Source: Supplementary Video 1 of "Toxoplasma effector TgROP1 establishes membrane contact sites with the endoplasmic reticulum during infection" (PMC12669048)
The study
The authors build a split-GFP sensor for close contacts between host organelles and the vacuole in which the parasite Toxoplasma gondii lives inside a host cell, and use it to look for the proteins involved.

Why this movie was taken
It is part of testing the sensor on host mitochondria in living cells. Human foreskin fibroblasts carry one non-fluorescent GFP part (GFP1-10) on the outer mitochondrial membrane. The type I parasites express mCherry and carry the other part (GFP β11) fused to a sequence that targets it to the parasite vacuole membrane. GFP can fluoresce only where the two parts meet. Mitochondria are labelled with MitoTracker Deep Red. The colours are not stated; most likely red is MitoTracker, blue is the mCherry parasites and green is reconstituted GFP. Single view, spinning-disk confocal, one frame every 3 min; the printed clock (read as h:min) runs from 00:03 to 02:00. Scale bar 5 µm.

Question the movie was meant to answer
Does GFP signal appear in living infected cells, and if so when and where relative to the parasites and the host mitochondria?

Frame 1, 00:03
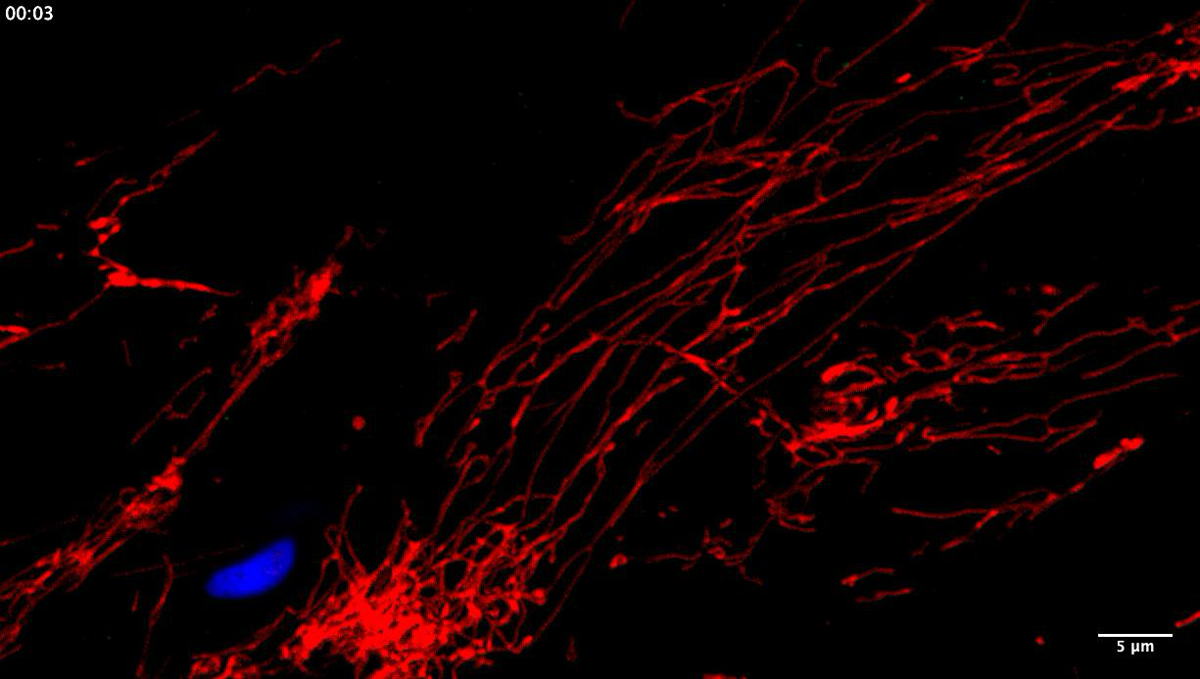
The system is a human fibroblast layer meeting *Toxoplasma*, and the sensor reports where the parasite's vacuole comes very close to a host mitochondrion. From other work, an invading parasite seals itself in a vacuole and secretes dense granule proteins, some of which insert into the vacuole membrane. In type I strains, one of these, MAF1, tethers host mitochondria by binding their outer membrane proteins. Here the parasite should also deliver β11 to that membrane, while the host holds GFP1-10 on the mitochondrial surface. GFP therefore needs invasion, secretion, close apposition and then chromophore maturation, so its appearance would lag behind first contact.

At 00:03 the host mitochondria look healthy: MitoTracker, whose uptake depends on membrane potential, fills long, branched tubules that spread from dense, probably perinuclear clusters along the cells' long axes, presumably on microtubules. One mCherry parasite, a slender body about 7 µm long consistent with a single tachyzoite, lies beside one such cluster and near a second mitochondrial bundle. The mitochondria do not wrap it, and no reconstituted GFP is evident around it or along the network. The parasite is probably still outside or only just inside a cell; without a marker for the vacuole or host membrane, this frame cannot say which.

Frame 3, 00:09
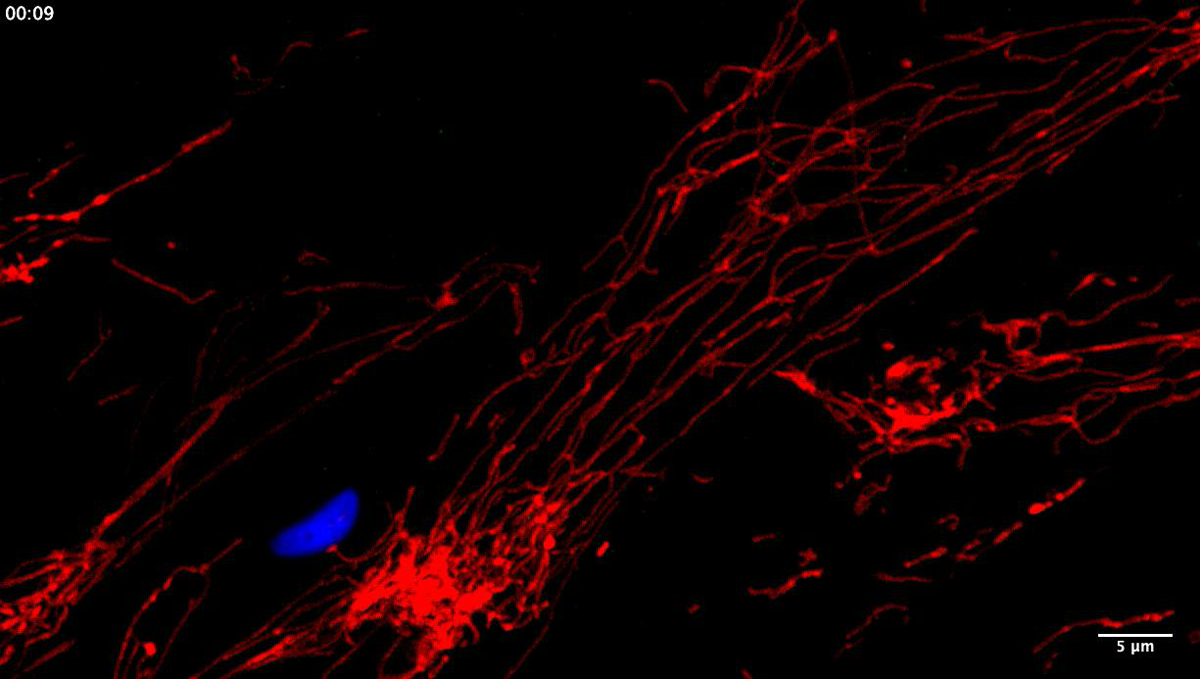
A host mitochondrion has now come up to the parasite. The perinuclear network beside it sends out a thin, curved tubule, still short of the parasite at 00:06, whose slightly swollen tip meets the parasite's flank by 00:09. Motors probably pulled it along microtubules, so this could be the start of tethering or a chance encounter; only persistence would separate them.

The parasite keeps its crescent shape and is carried largely with this cell: it moves about 5 µm in 6 min, roughly two-thirds of it shared with the perinuclear mesh, while the neighbouring fibroblast's network shifts the opposite way. The remaining 2 µm or so is its own slow displacement relative to the mesh. Gliding tachyzoites cover micrometres per second in other studies, so this one is settled, which fits recent invasion but also firm attachment outside.

No reconstituted GFP appears at the touching point. Light microscopy cannot show whether the membranes are close enough for complementation, and β11 may not yet be displayed or the chromophore mature. In the neighbouring fibroblast, the clumped mitochondrial bundle opens into long, fine tubules, ordinary remodelling that need not involve infection.

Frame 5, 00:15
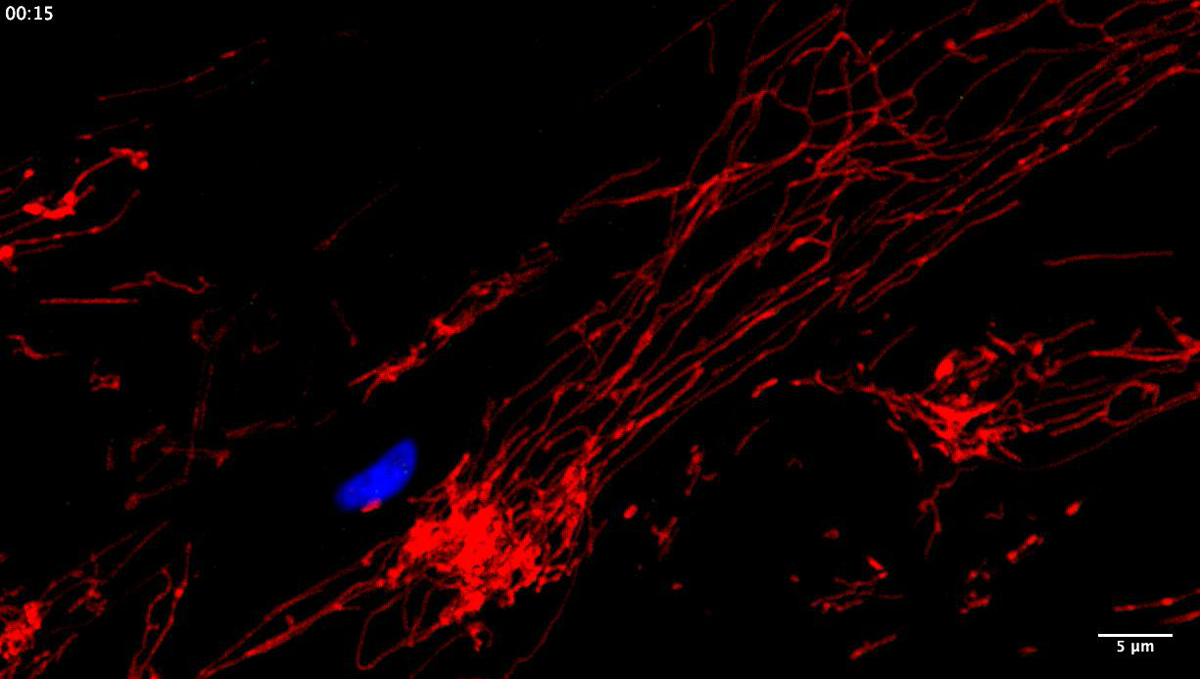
The mitochondrial contact holds, which favours tethering over a chance encounter. By 00:12 the tubule tip has flattened along the parasite's flank, still joined to the perinuclear network by a thin thread. By 00:15 the thread is no longer visible, yet a patch of mitochondrion about 1 µm long stays on the same flank as parasite and host cell shift together. Fission, or a thread breaking under tension between the anchored tip and the network, could have cut it loose; it may also simply have left the focal plane. The patch keeps its MitoTracker label, but pre-loaded dye can be retained, so this says little about its current potential.

A lasting hold would fit a parasite already inside its vacuole and displaying MAF1, though neither is shown. No reconstituted GFP marks the patch; the few pinpoint specks over the parasite are not distinguishable from noise. Beyond the parasite, the long mitochondrial bundle on its other side now appears as shorter pieces and a clump, from remodelling or focus change.

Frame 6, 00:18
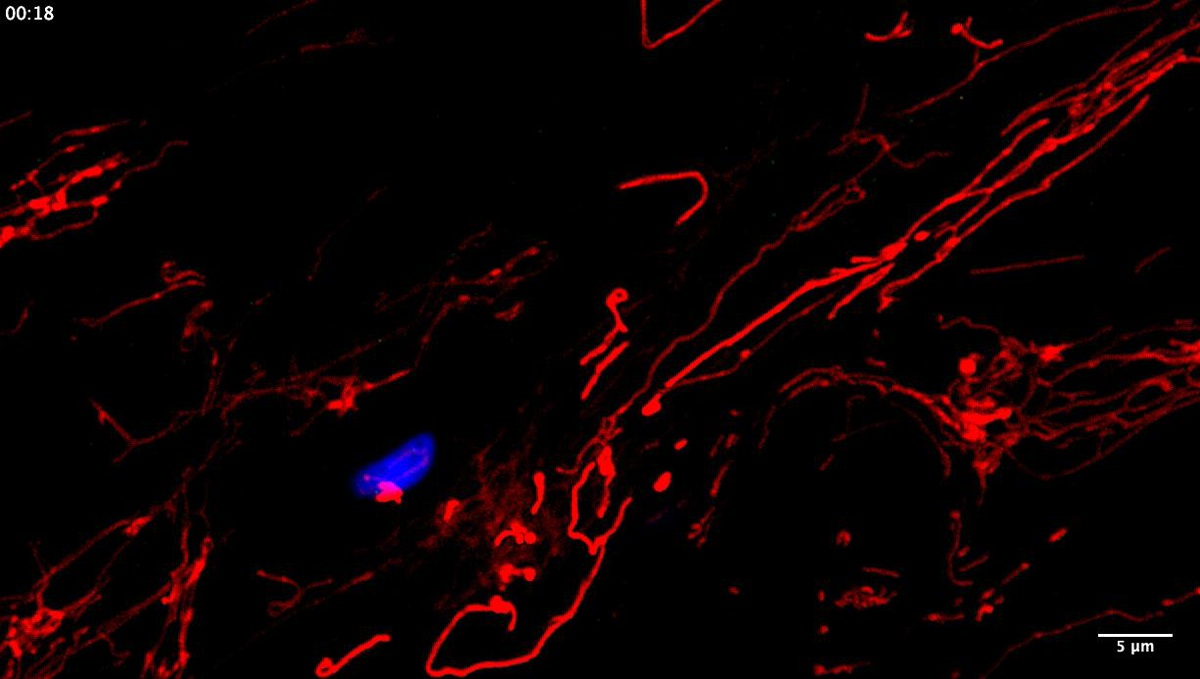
The fibroblast beside the parasite seems to lose its dense perinuclear network and most of its fine tubules within 3 min, but a change of focal plane probably explains much of this. A dim MitoTracker haze replaces the cluster, with a few thick, blunt tubules and loops around it, while the neighbouring fibroblast's cluster looks much the same. Rapid fragmentation, swelling or depolarisation with dye loss could contribute; the fibres' return in later frames would argue against real collapse.

The mitochondrial patch is still on the parasite's flank, now about 2 µm across and partly overlapping the mCherry body. This strengthens the case for tethering, although the patch may only look larger because more of it is in focus.

Inside the parasite, a faint MitoTracker loop appears, probably its own single mitochondrion, which is often lasso-shaped in other studies. It should not be read as host contact. No reconstituted GFP is evident at the patch or along the loop.

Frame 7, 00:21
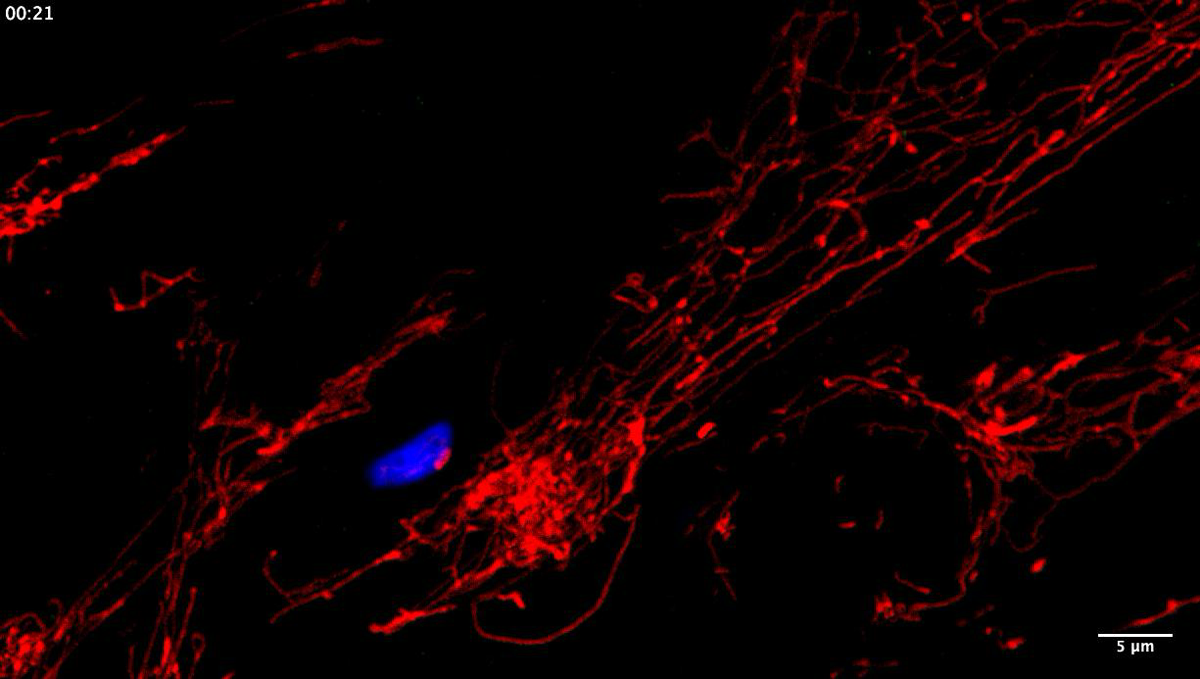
The host's mitochondrial network never collapsed. By 00:21 the fibroblast beside the parasite again shows a dense perinuclear mesh and long, fine tubules running along the cell. Rebuilding all of that in 3 min is much less likely than a return to the earlier focal plane, so the thick tubules and haze at 00:18 were mostly a different optical slice.

The parasite still carries a MitoTracker patch, but it is now only about 1 µm long and lies roughly 3 µm farther along the flank, near the end facing the perinuclear cluster. A tethered mitochondrion could have slid along the membrane, or the parasite could have turned; equally, this focal plane may show another fragment. The case for one fixed attachment, which I called strengthened at 00:18, is therefore weaker, though mitochondrial material still touches the parasite.

No reconstituted GFP is evident at the patch. Contact visible at this resolution has not yet produced detectable complementation.

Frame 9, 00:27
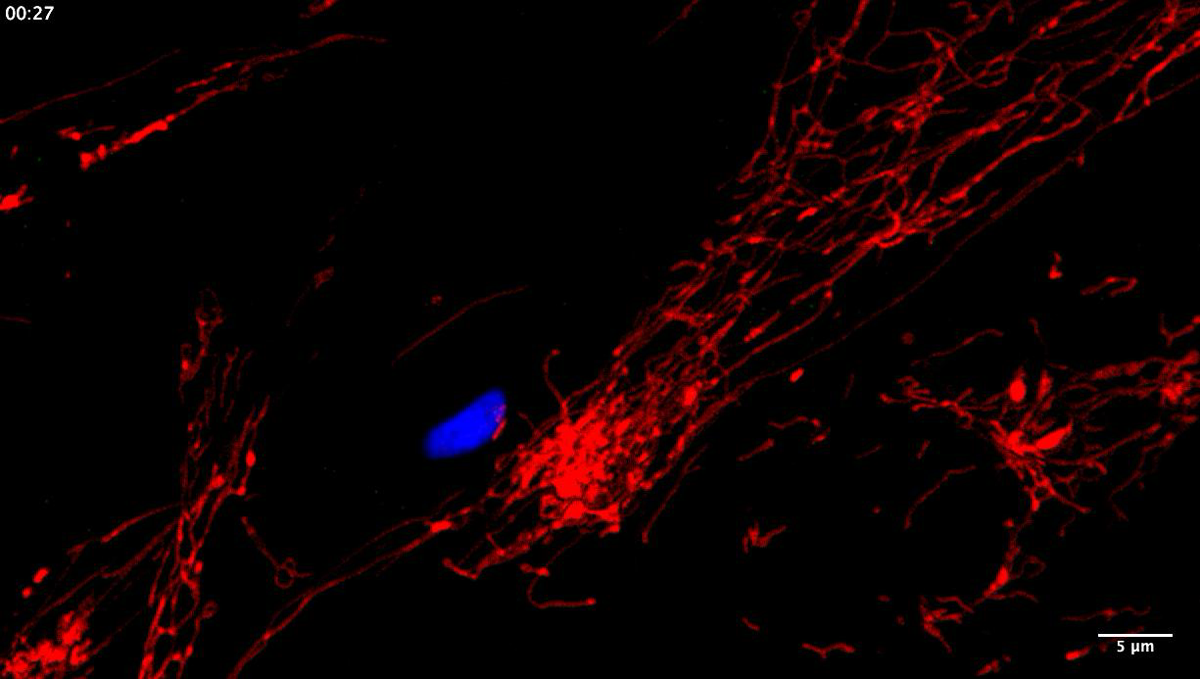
Mitochondrial material has kept its hold on one part of the parasite for at least 6 min, near the end facing the perinuclear cluster. The patch thins by 00:24 into a strip about 1.5 µm long pressed along the flank, and by 00:27 a second short piece seems to lie end to end with it. This partly restores the case for tethering, since adhesion would spread a mitochondrion along the vacuole membrane, but the strip could also be the same object seen edge-on.

The parasite moves about 4 µm together with that perinuclear cluster, while the neighbouring fibroblast's network shifts in a different direction. It therefore travels with this cell, whether inside it or firmly stuck to it. The bundle on its far side dwindles to a fine tubule, by withdrawal or leaving focus, so the host network as a whole is not gathering round the parasite.

No reconstituted GFP is evident at the strip; the scattered specks do not persist.

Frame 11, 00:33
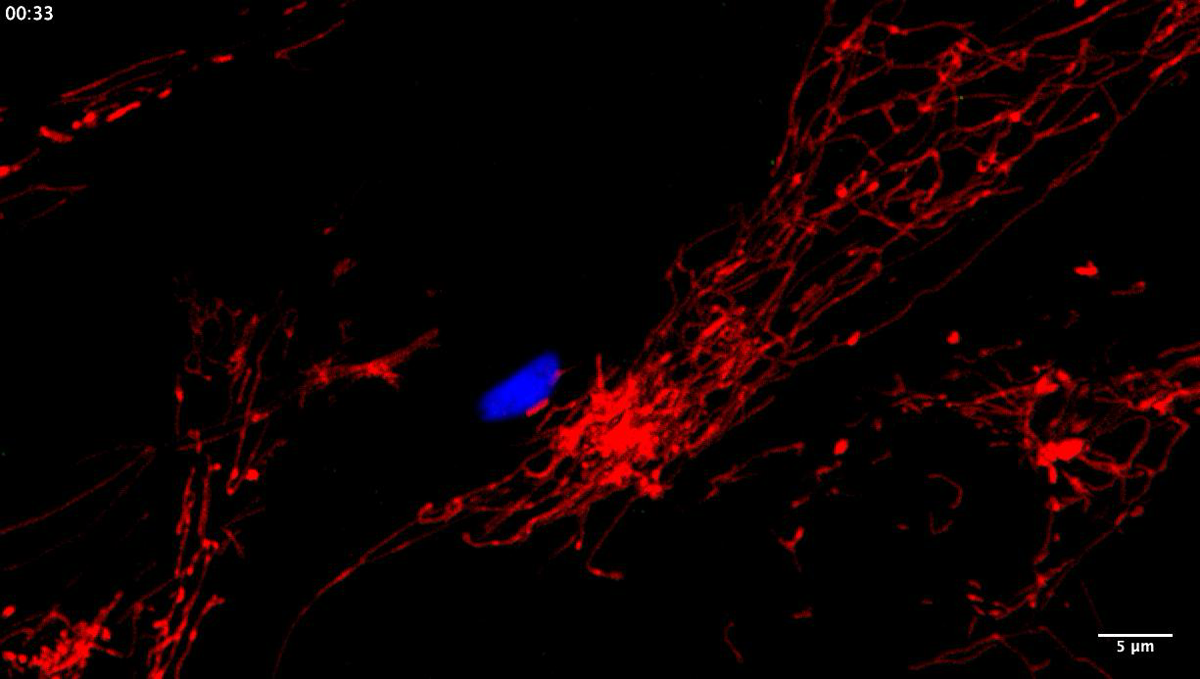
A host mitochondrion is now holding the parasite's flank while apparently sliding along it. The strip stays pressed to the side facing the perinuclear cluster for another 6 min, through about 4 µm of shared movement of parasite and cluster, which makes a passing encounter less likely. It also shifts roughly 2 µm from the nearer end toward mid-body, gradually separating from the second, dimmer piece near that end. If this is a tether, it probably consists of many weak, renewable links in a fluid vacuole membrane rather than a fixed anchor, although slow turning of the parasite would look similar.

The dimmer piece overlaps the mCherry body and could be the parasite's own mitochondrion, but a faint thread projecting from it at 00:33 makes a host tubule plausible. Fine tubules at the cluster's edge now reach to within about 1 µm of the strip, without clearly joining it.

No reconstituted GFP is evident along the strip; isolated specks lie elsewhere and do not recur. Apposition has therefore outlasted 12 min at this face without detectable complementation.

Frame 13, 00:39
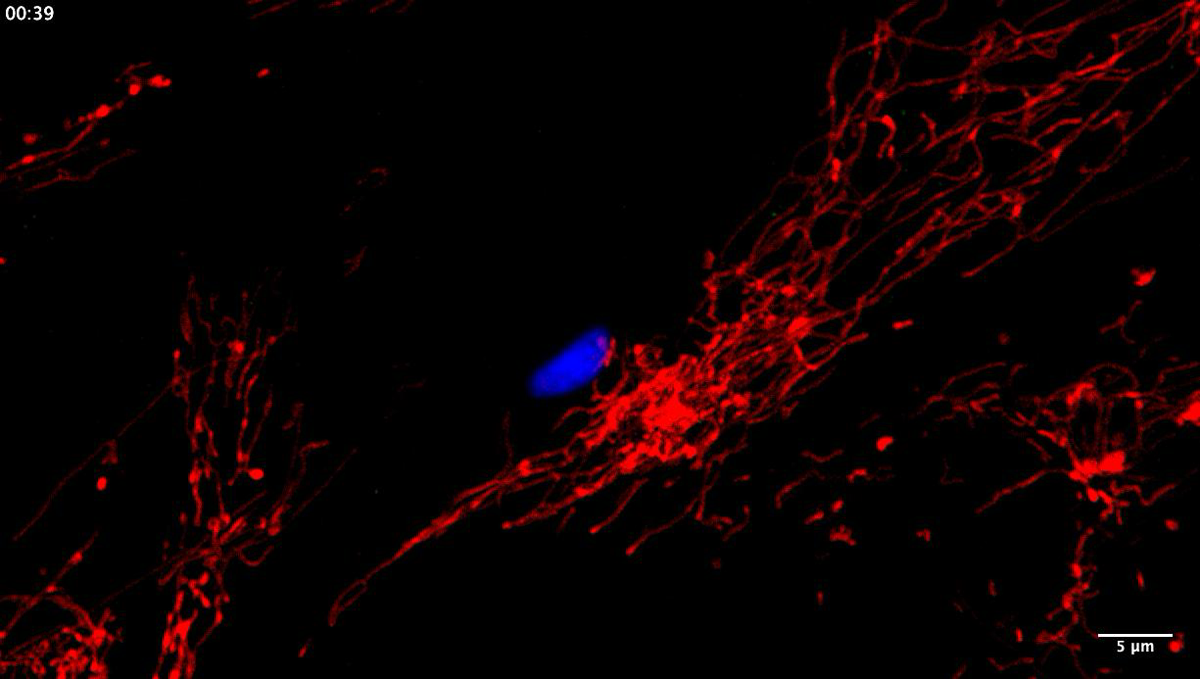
The host mitochondria now touch the parasite mainly at the end facing the perinuclear mesh. By 00:36 the mid-body strip is gone and a piece about 1.5 µm long lies roughly 2 µm nearer that end; by 00:39 it has become two short segments, one beside the parasite and one overlapping its mCherry. The strip may have slid back, or may have detached or left focus while the dimmer piece stayed, so my account at 00:33 of one mitochondrion sliding along the flank is less secure. The contact zone has persisted, but its mitochondria may exchange. The overlapping segment could still be the parasite's own mitochondrion.

A fine tubule from the mesh now seems to curve up toward this flank, perhaps a new link. Parasite and mesh again move together, by almost 4 µm, so the parasite still travels with this cell.

No reconstituted GFP is evident at the contact, fitting incomplete β11 delivery, chromophore maturation, or membranes still too far apart.

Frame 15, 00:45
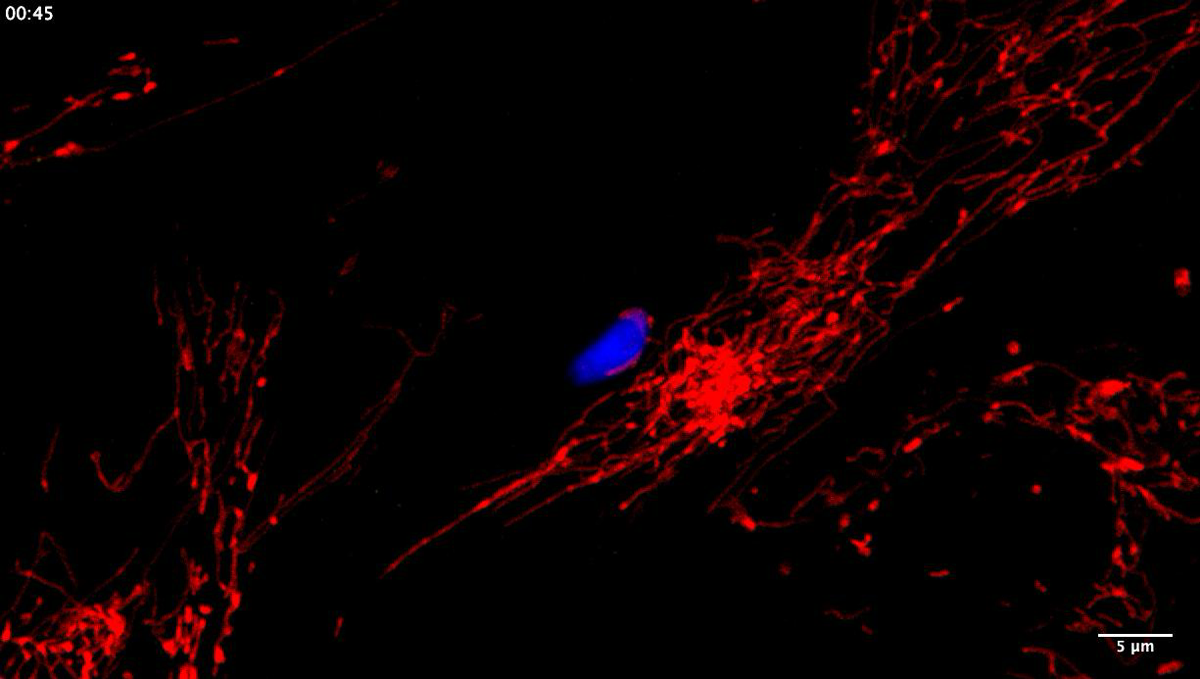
MitoTracker-labelled material now covers more of the parasite, probably because host mitochondria are spreading along its surface. By 00:42 an arc lines the end nearest the perinuclear mesh, and a separate thin strip lies along the flank facing the mesh, where a fine host tubule curves in. By 00:45 the arc has become a cap about 2 µm across, with a small bead outside the mCherry body, and the strip, about 2.5 µm long, remains without a visible link to the mesh. Gaining a second site while keeping the first fits adhesion at several points on a vacuole membrane.

The bead favours host mitochondria at the cap. The strip overlaps the mCherry edge and could be part of the parasite's own peripheral, lasso-shaped mitochondrion, so coverage may be overestimated.

Parasite and mesh again move together by 3–4 µm. No reconstituted GFP is evident at either site, so wider apparent contact still precedes any detectable complementation.

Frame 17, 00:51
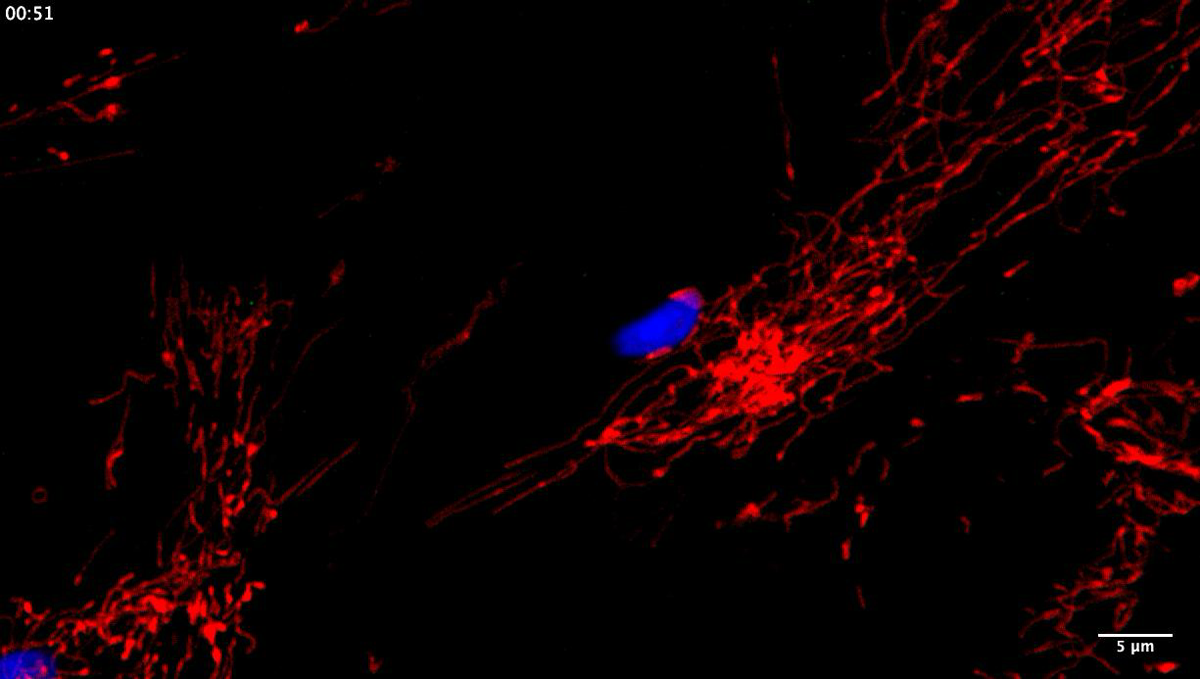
Host mitochondria are keeping two footholds on the parasite while the perinuclear mesh closes in beside them. The cap at the near end persists and by 00:51 is a brighter crescent hugging the parasite's outline, as expected if adhesion spreads a mitochondrion over the vacuole membrane. The flank strip shortens to a brighter piece about 1.5–2 µm long, nearer the opposite end. It may be contracting or sliding, or focus may have changed, and it could still be the parasite's own mitochondrion. Fine tubules from the mesh now reach the flank between these sites, so new links could form there, although parasite and mesh again travel together by 3–4 µm without revealing which strands are attached.

The flank strip may also give the first hint of complementation. A faint GFP point lies directly on it at 00:48 and is barely visible by 00:51. It is no brighter than the strongest specks elsewhere in the field, so only its position on a contact sets it apart, and noise remains possible.

A second mCherry parasite comes into view at the field edge from 00:48, overlapping the neighbouring fibroblast's dense mitochondria. Cell or field movement probably exposed it; its invasion was not seen, and overlap does not prove contact. The small part in view shows no convincing GFP.

